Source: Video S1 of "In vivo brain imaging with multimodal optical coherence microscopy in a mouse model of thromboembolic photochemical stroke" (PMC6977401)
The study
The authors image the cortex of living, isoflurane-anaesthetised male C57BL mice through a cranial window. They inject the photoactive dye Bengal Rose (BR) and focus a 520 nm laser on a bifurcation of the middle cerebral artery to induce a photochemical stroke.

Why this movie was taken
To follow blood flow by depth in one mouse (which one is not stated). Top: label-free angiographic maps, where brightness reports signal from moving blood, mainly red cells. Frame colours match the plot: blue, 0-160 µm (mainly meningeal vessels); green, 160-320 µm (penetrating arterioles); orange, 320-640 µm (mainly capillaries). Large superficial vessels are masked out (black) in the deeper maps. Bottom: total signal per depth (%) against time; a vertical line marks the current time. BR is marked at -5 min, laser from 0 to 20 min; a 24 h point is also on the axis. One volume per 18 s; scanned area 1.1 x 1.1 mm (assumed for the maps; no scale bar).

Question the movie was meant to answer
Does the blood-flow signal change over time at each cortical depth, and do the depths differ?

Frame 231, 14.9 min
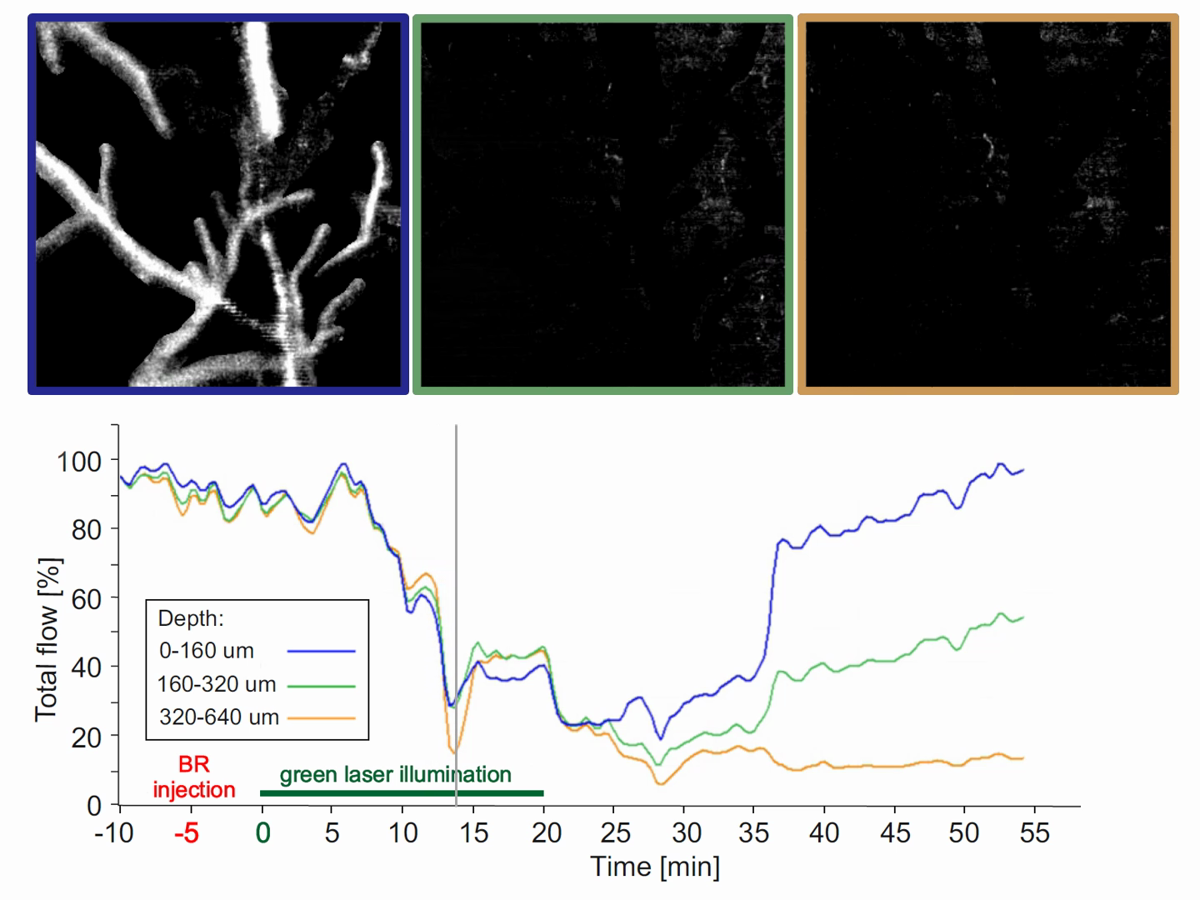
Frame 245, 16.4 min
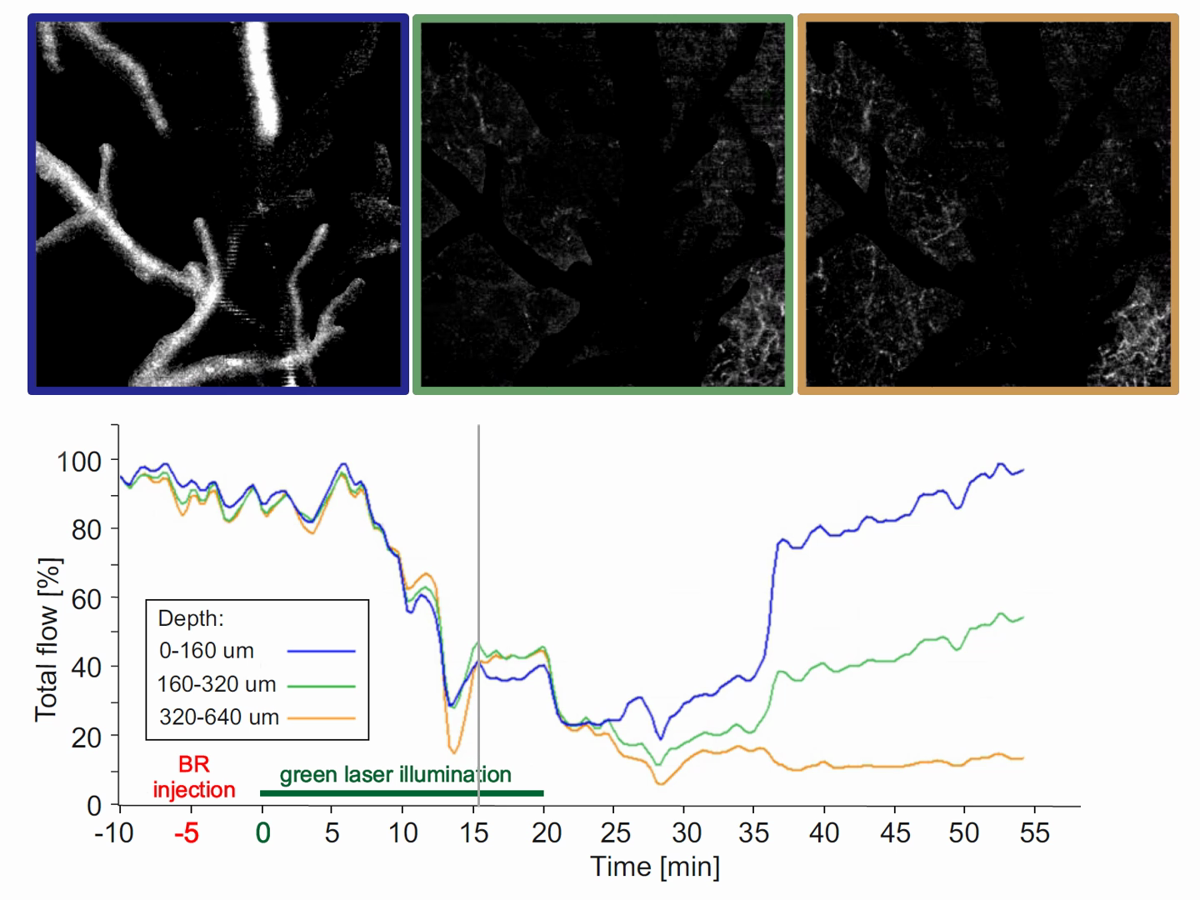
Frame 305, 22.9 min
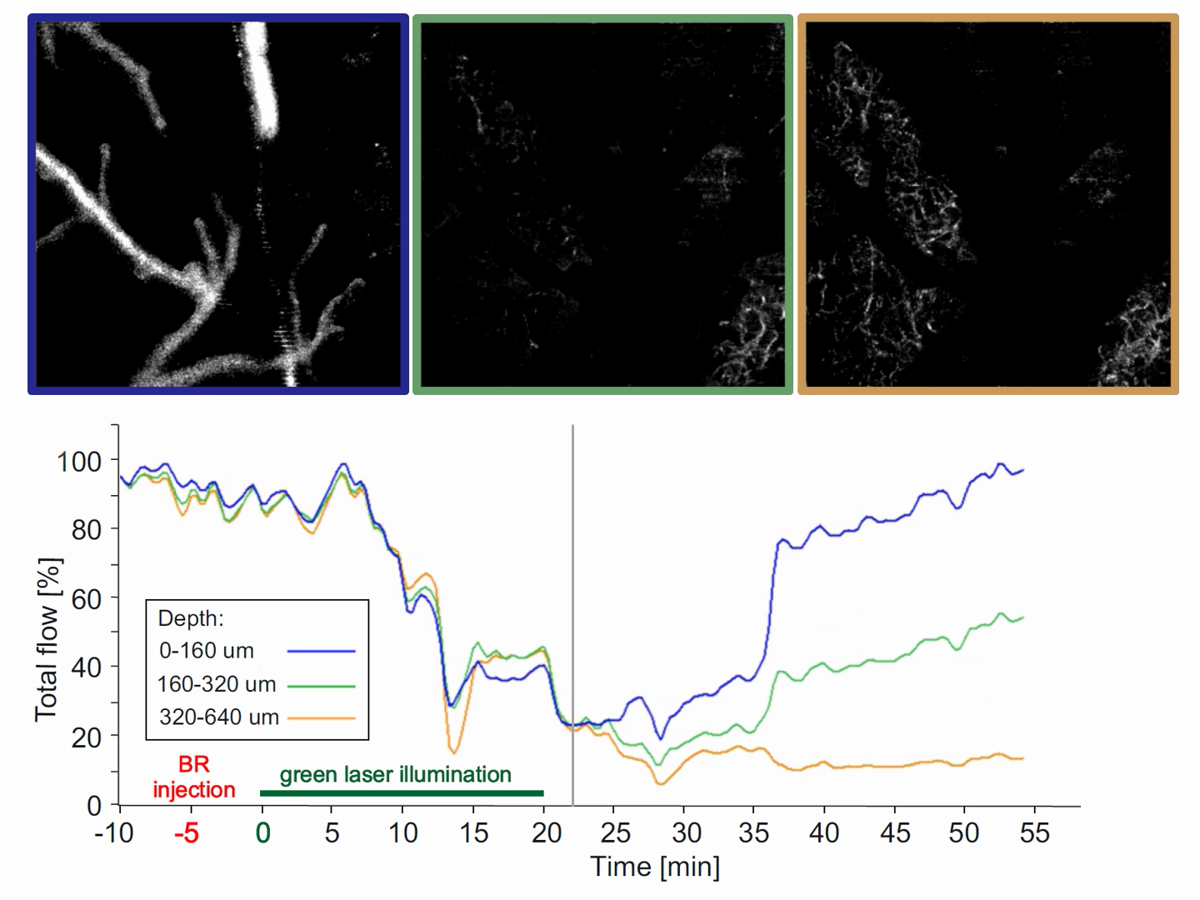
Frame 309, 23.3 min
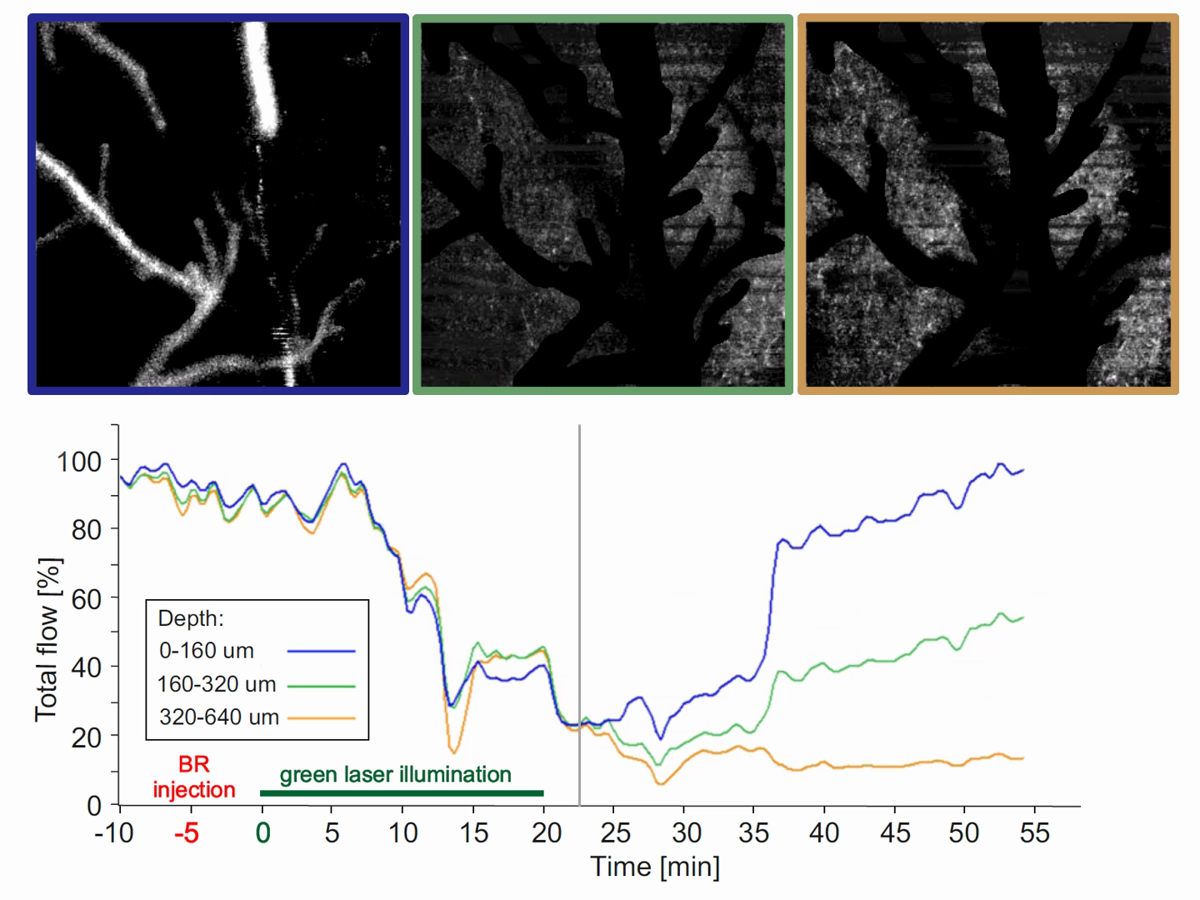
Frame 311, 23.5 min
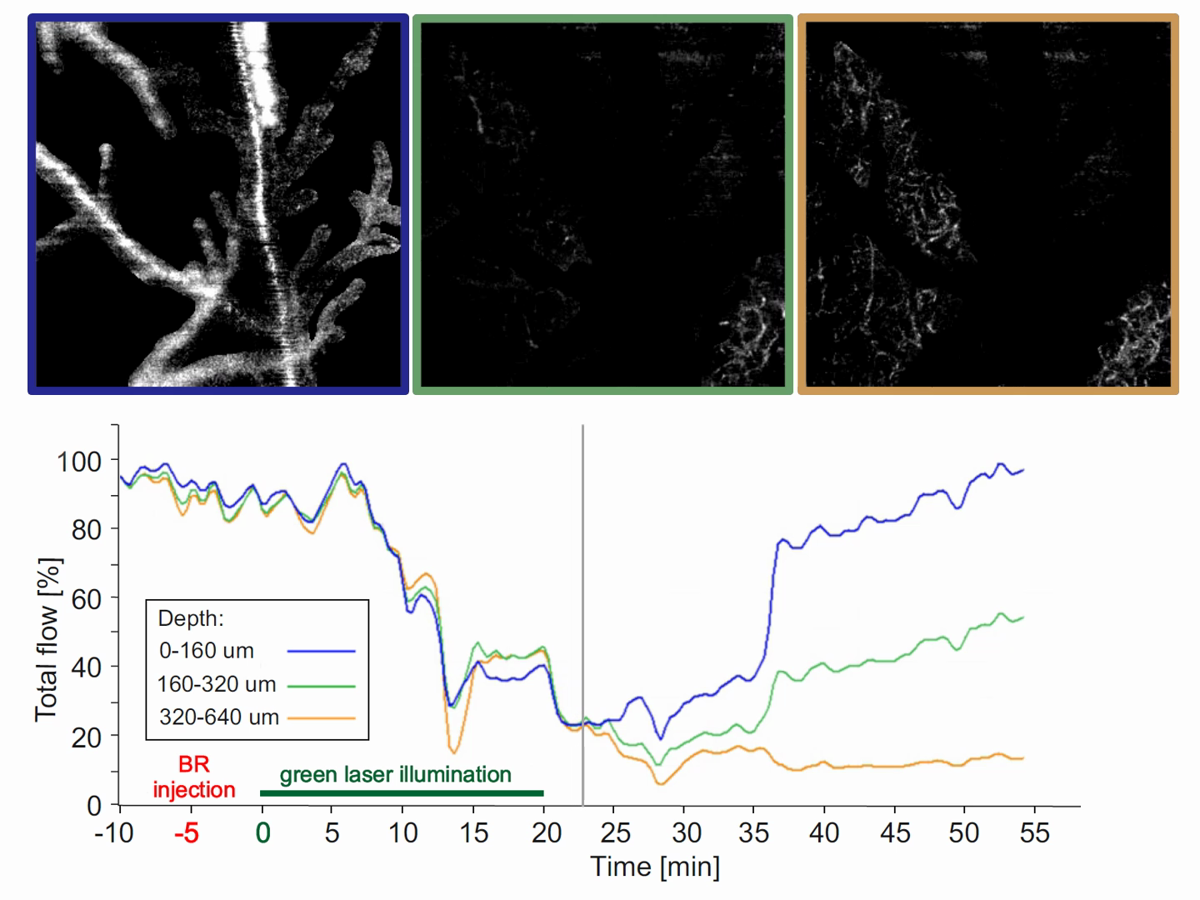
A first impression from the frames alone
Two abrupt joint collapses of left branch and capillaries, with the same recovery order. Frames: near 13.9 and again near 28.4 min on the plot clock, both deeper maps go almost dark within one volume. The left branch empties or narrows in the matching meningeal volume, while the trunk above the occlusion stays full. Both times the lower-right corner recovers first and the left bed follows. Earlier trunk closures left much of the left bed perfused, so a trunk plug alone does not explain this. Established: spreading depolarisation in ischaemic cortex can carry a constriction wave. Inference: two such waves, roughly 15 min apart, may cross the field; an embolus or a brief pressure fall could also act. At 18 s per volume no moving front is resolved, so propagation is not shown.

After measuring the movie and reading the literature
Two brief blackouts of brain capillary flow
During an induced stroke in one mouse, the blood-flow signal of nearly all imaged capillaries and of a surface branch vanished twice, each time within one roughly 17-second scan, and returned corner first over minutes; the cause was not measured, but two whitening waves in one other mouse's movie make vessel-squeezing spreading depolarisations the leading guess.

What is untested comes first. Nothing here records depolarisation, blood pressure or lumen width, and no moving front was resolved inside the collapse volumes. The cause is inferred.

What is seen: in one mouse, as clots starve the cortex, signal disappears twice from almost all capillary beds at both deeper levels within one volume, at about 13.9 and 28.4 min. The 320-640 um signal drops from 34 to 1.7 grey levels, then, from an already poor 2.3, to 0.4. The left surface branch empties or thins with the beds. The lower-right bed recovers before the left beds in 2 of 2 events. Image shift and in-plane motion do not explain this. Some upper-left signal outlasted the second collapse by one volume.

Three corrections. The superficial panel trails the deep panels by one volume, so 'capillaries first' is a display offset. The trunk that stays bright includes a vein and also dips to about two thirds. A third drop at 21.3 min does not recover.

Why? In event 1 the emptied stretch moves between segments on the same scan rows, about 0.3 mm in one volume. In event 2 it does not: both segments are lowest together, when the trunk dips too. So movement is supported in 1 of 2 events. The stronger hint comes from brightfield Video S2, apparently another mouse, where 2 of 2 pallor waves travel mainly right to left. Vessels fade by eye, but narrowing was not measured. Scaled by the 1.1 mm scan streak, speeds are about 11 and 5 mm/min; the first is fast for spreading depolarisation, and camera exposure changed during it.

I favour spreading depolarisations with vasoconstriction, about 60% for event 1 and 45% for event 2. Emboli with shifting collaterals are the main rival. A pressure fall remains possible, especially for event 2: pulse rate was unchanged there, but rate is not pressure, and hypotension can mimic such drops.

The paper plots both dips and mentions the first fall, attributing it to occlusion; the rebound, repeat and recovery order are not discussed in what I read. Fig. 3 was read through its text, not opened. The nearest opened paper, PMC9259535, already shows spreading ischaemia in rats with electrical proof. What is left as new is a depth-resolved picture of two blackouts in one mouse. DC potential and arterial pressure during the same scan would decide.

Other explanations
1. Emboli or re-plugging with shifting collateral supply (about 25%; higher, about 30%, for event 2). For: mobile clots in this model, abrupt trunk changes between volumes (frames 355-363), and the C1-to-E shift in event 1 could be a moving meeting point of two supplies. Against: needs joint loss in left, central and lower-right beds; does not predict a travelling whitening in S2.
2. Brief systemic pressure fall (about 10% event 1, 20% event 2). For: field-wide, trunk/vein signal falls to 63-68%; I found no pressure record in the passages read. Against: staged regional recovery; in event 1 bottom vessel F keeps 61% and G 81% while C1 is 3%. Unchanged pulse rate (event 2 only) excludes cardiac slowing, not hypotension. PMC9259535 shows hypotension can give synchronous, non-propagating falls.
3. Motion, focus or display (below 5%). Against: no xy shift, motion brightens the maps, pial vessels change too. The display floor may exaggerate darkness. Axial focus could not be checked.
4. Laser switching (below 5%): events at 13.9 and 28.4 min match neither edge of 0-20 min; the 21.3 min step is nearer.

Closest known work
Nearest opened: PMC9259535: rat global ischaemia under isoflurane; ischaemic SD with transient flow drop to 11.9%, called spreading ischaemia, contrasted with passive hypotensive drops. Same: abrupt near-total transient flow loss in ischaemic cortex. Differs: SD proven by DC and pressure measured there, rat, global ischaemia, laser Doppler/speckle. Left as new here: only the depth-resolved angiographic picture of two joint blackouts with the same corner-first recovery, in one mouse, cause unproven.
PMC9012276 (opened): peri-infarct SDs in mouse MCA occlusion; its reference list cites Shin 2006 'Vasoconstrictive neurovascular coupling during focal ischemic depolarizations' (not opened; by title the closest). No OCT angiography in the passages read.
PMC10849032 (opened by keyword): acute flow after mouse photothrombosis; no SD passage returned.
PMC8037646 (abstract only): arteriole diameter with SD, two-photon, anaesthetised mice.
PMC7152803 (abstract only): OCT angiography at three cortical depths after photothrombosis; chronic recovery.

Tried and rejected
Deep-before-superficial order: a one-volume panel offset. Row profiles inside collapse volumes as a front: none clear. Event 2 as a repeat of the C1-to-E shift: not found. Cardiac slowing in event 2: not seen (event 1 not measured). S1 and S2 as the same mouse: vessels do not match in the orientations compared. The laser-onset and S2 vessel-contrast step failed, so S2 times run from movie start at an assumed 30 fps and 20x; the scan period then reads 15.7 s (18 s stated), so S2 speeds may be 10-15% too high. No search returned OCT of SD in photothrombosis. All 40 calls are used, so no missing test could be run for this revision.

